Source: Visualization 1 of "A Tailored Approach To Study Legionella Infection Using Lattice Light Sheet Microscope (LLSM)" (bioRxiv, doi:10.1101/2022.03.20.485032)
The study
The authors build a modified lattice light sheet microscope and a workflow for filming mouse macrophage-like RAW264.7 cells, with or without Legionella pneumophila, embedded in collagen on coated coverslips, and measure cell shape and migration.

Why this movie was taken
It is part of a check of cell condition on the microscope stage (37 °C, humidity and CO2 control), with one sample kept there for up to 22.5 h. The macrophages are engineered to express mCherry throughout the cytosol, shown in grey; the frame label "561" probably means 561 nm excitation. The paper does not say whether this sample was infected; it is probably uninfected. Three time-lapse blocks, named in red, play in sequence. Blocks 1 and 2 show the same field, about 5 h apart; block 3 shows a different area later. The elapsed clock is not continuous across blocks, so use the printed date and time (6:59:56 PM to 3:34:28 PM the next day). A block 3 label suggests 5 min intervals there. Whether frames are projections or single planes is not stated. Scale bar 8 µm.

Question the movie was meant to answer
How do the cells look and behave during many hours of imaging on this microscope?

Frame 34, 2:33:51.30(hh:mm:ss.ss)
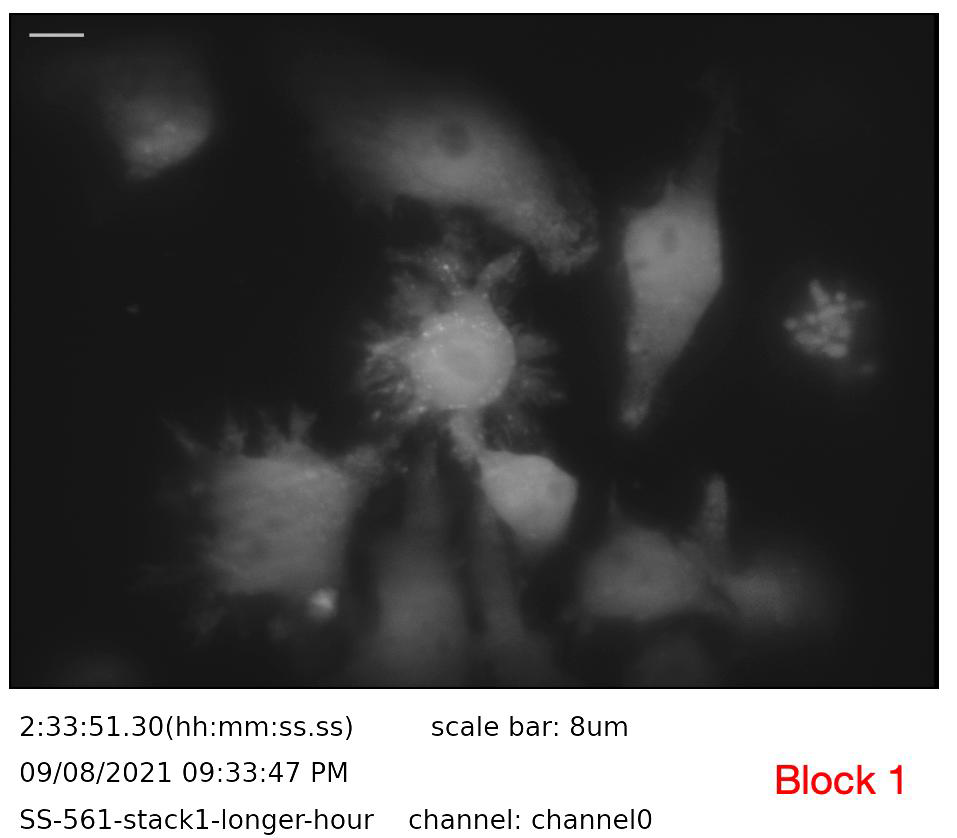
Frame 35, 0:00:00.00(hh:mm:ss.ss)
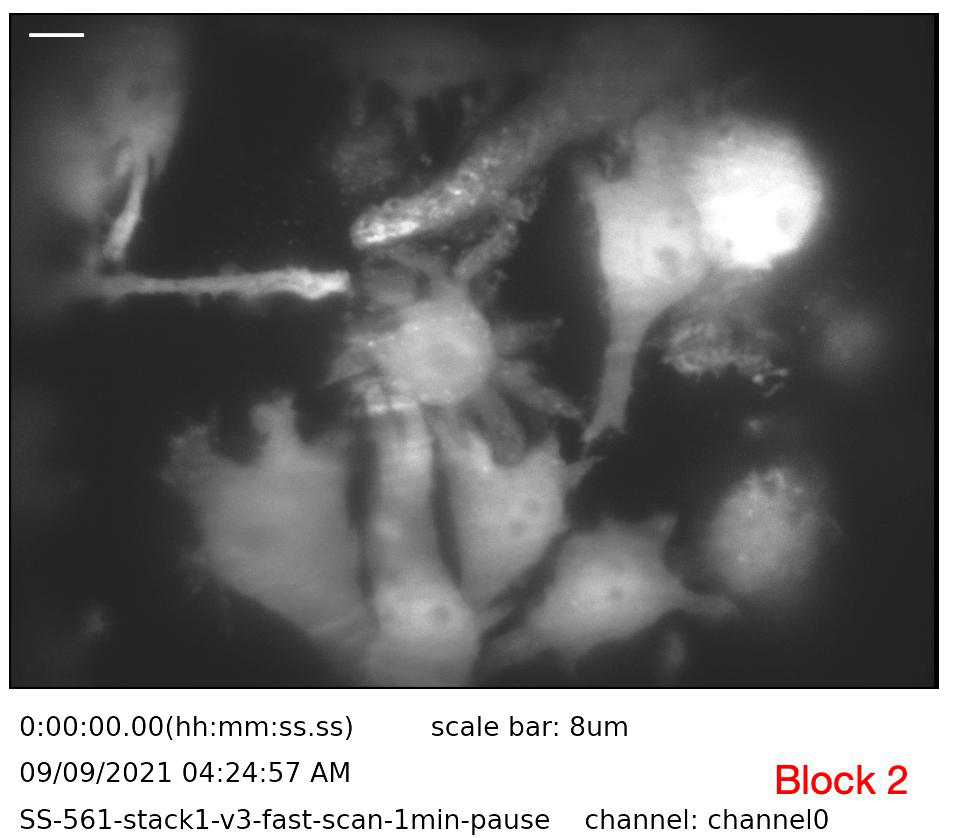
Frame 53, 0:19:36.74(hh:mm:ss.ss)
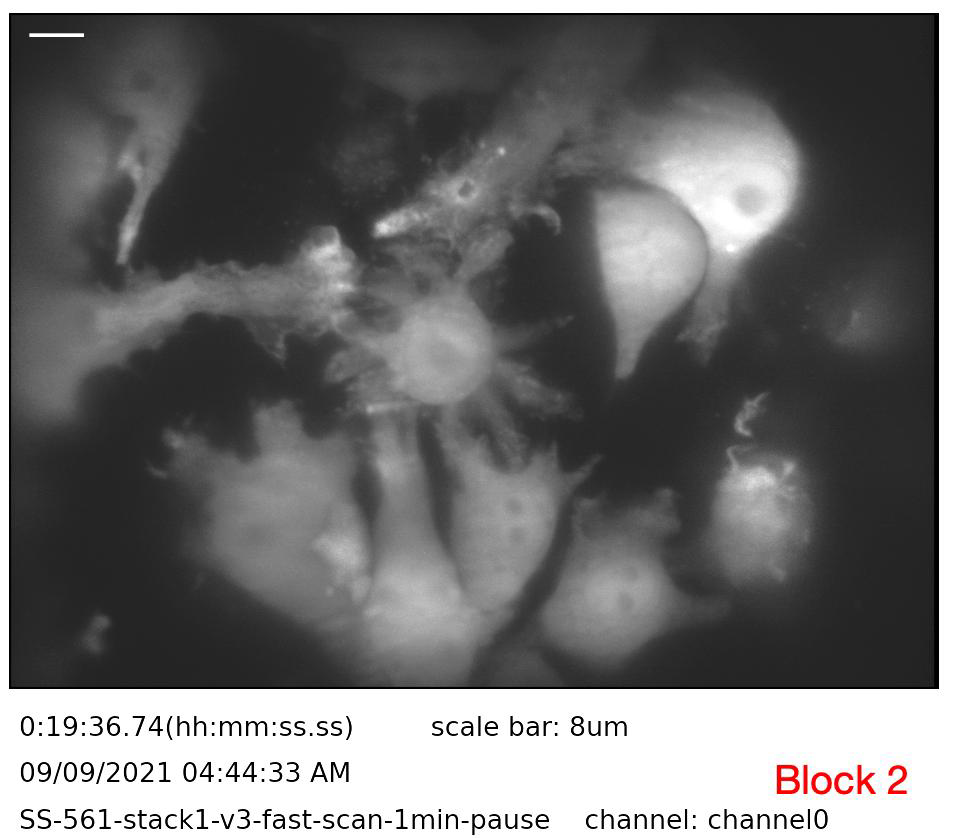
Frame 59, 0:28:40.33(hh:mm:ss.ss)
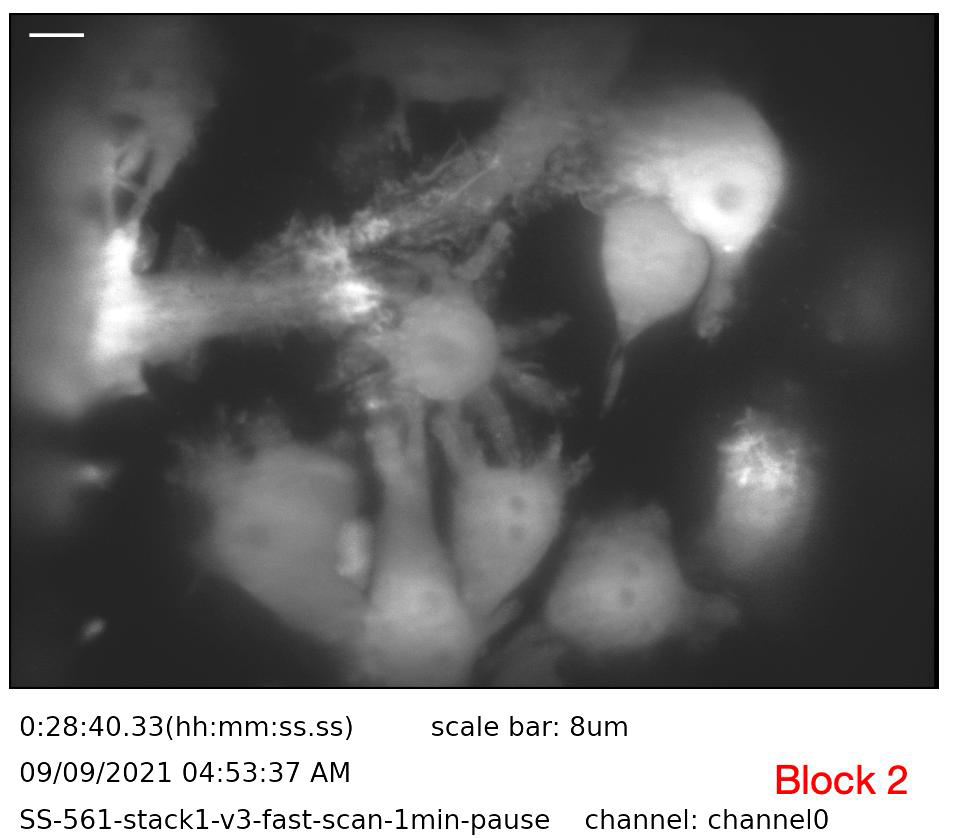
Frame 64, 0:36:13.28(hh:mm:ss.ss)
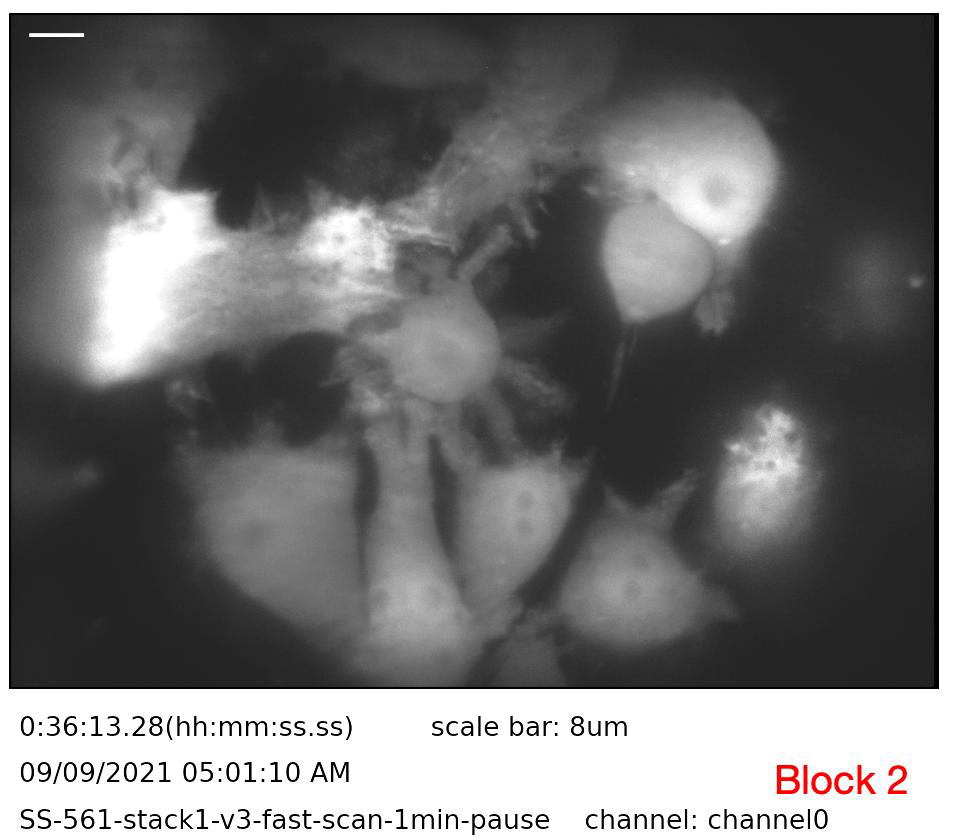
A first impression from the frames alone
One immobile, spiked macrophage stays the meeting point of several neighbours' processes, apparently for many hours. Seen: late in block 1 the lower-left cell, an elongated cell and a newly formed daughter all reach the compact cell. After the unfilmed gap, three broad fronts from below still end on it, and a thin left arm and a granular process end at or just beside it. It barely moves and is not visibly engulfed. Inference: it could secrete an attractant, offer adhesion, or be under prolonged inspection by phagocytes. Crowding is the null explanation. Identity across the gap is probable, not proven.

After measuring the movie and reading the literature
One spiky macrophage touched by several crowded neighbours
In one crowded field of mouse macrophages, several neighbours appear to touch a compact spiky cell in the middle, but it is a single case seen in projection, and crowding plus normal respreading after division could account for it.

The tests that would prove a hub cannot be run here: there is one such cell, no z information, no markers and no set of fields for randomised targets. My orientation score passed a synthetic hub but missed visible real convergence, so it counts neither way.

What is seen: a compact macrophage with a crown of spikes lies mid-field in blocks 1 and 2, and neighbours come up to it. In eight segmented frames its projected contacts number 1, 0, 3, 2, 5, 4, 4 and 3. It has the most contacts of any cell in four frames, ties in one and is exceeded in three. Three partners stay in contact in all four sampled frames of block 2. Those results favour the first reader, and contact in projection is confirmed.

Other parts are weaker than claimed. Its stillness is only partly unusual: it is second least mobile of four tracked cells in block 1, but fourth of five in block 2. The meeting changes membership. The upper neighbour's nucleus moves away, though its tail touches again at frame 28; the lower-left cell has no contact in the four sampled block 2 frames; the left arm touches, broadens, rounds up and is separate by frame 89. For one neighbour the direction was set beforehand: the central stalk points down from frame 6, the mother already had a process aimed at it, and the daughter respread along that line. Daughters respreading along retraction fibres are known.

The best explanation is crowding around a centrally placed, widely spiked cell, with post-division respreading for one neighbour, about 70%. That crowding suffices is inferred, not modelled. An adhesive anchor remains possible because of the persistent partners; an attractant or inspection of a dying cell is untested. The cell dims more than reference cells, which bleaching, saturation or spreading could also give. Some contacts may be overlap, as the paper's routine makes maximum-intensity projections.

Identity across the gap, 6 h 51 min by the printed clocks, rests on position and form. In block 3, long processes cross beneath a cell that then divides, seen by eye only.

Fig. 3 shows the cell but outlines only dividing cells; the passages read describe no hub. No other movie has a comparable field. I found no printed report of a macrophage hub, but one unexplained case adds little, so interest is low.

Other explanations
1. Projection overlap (can coexist with any other, about 50% for at least some contacts). For: the paper's routine makes maximum-intensity projections, although it does not say so for this movie. Against: the daughter's bridge looks continuous with the stalk, frames 25-34. No z data.
2. Favoured adhesive anchor, about 12%. For: 3 partners in 4 of 4 sampled block 2 frames. Against: slow spread cells packed together would look the same.
3. Attractant from the compact cell, about 5%. For: neighbours arrive close together late in block 1. Against: the upper cell's nucleus moves away and the left arm withdraws. Untested.
4. Inspection of a dying cell, about 3%. For: its disc mean falls 224 to 142 against 144 to 121 in a reference cell (block 1), and 187 to 124 against 172 to 140 (block 2). Against: nucleus and spikes remain, no engulfment seen; bleaching, saturation and spreading are not separated.
5. Shared collagen fibre or gel strain, about 5%; collagen is not shown, untestable.

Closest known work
Nearest opened: PMC7614879 (passages read): retraction fibres keep a memory of interphase shape and daughters respread along them. Same: the one daughter's path here. Differs: not macrophages, no multi-neighbour contact. What is left as new is only that several macrophages touch one compact cell, n = 1, cause untested.
PMC3773336 (passages read): contact inhibition of locomotion, citing macrophage dispersion. Differs: mainly neural crest on micropatterns; predicts separation, not a hub.
PMC6478854 (passages read): contracting fibroblasts attract macrophages through collagen strain. Differs: target is a fibroblast and attraction is measured.
Not opened, abstract openings only: PMC13061319 (self-generated C5a gradients), PMC4398973 (hemocyte repulsion), PMC6787037 (macrophage nanotube-like protrusions).

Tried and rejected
Radial-orientation score, two forms: passed a synthetic hub, missed visible real convergence; not used either way. One version printed nothing. Stitching seam at the square process tips: rejected, edges fit the compression grid. Dimming as a death sign: unresolved, the central cell dims more than its reference cells. Searches for macrophage-to-macrophage hubs: no direct match. Corrected from my first version: the upper cell does not simply lose contact, since its tail is in contact again at frame 28; and central has the most contacts at frame 34 too.

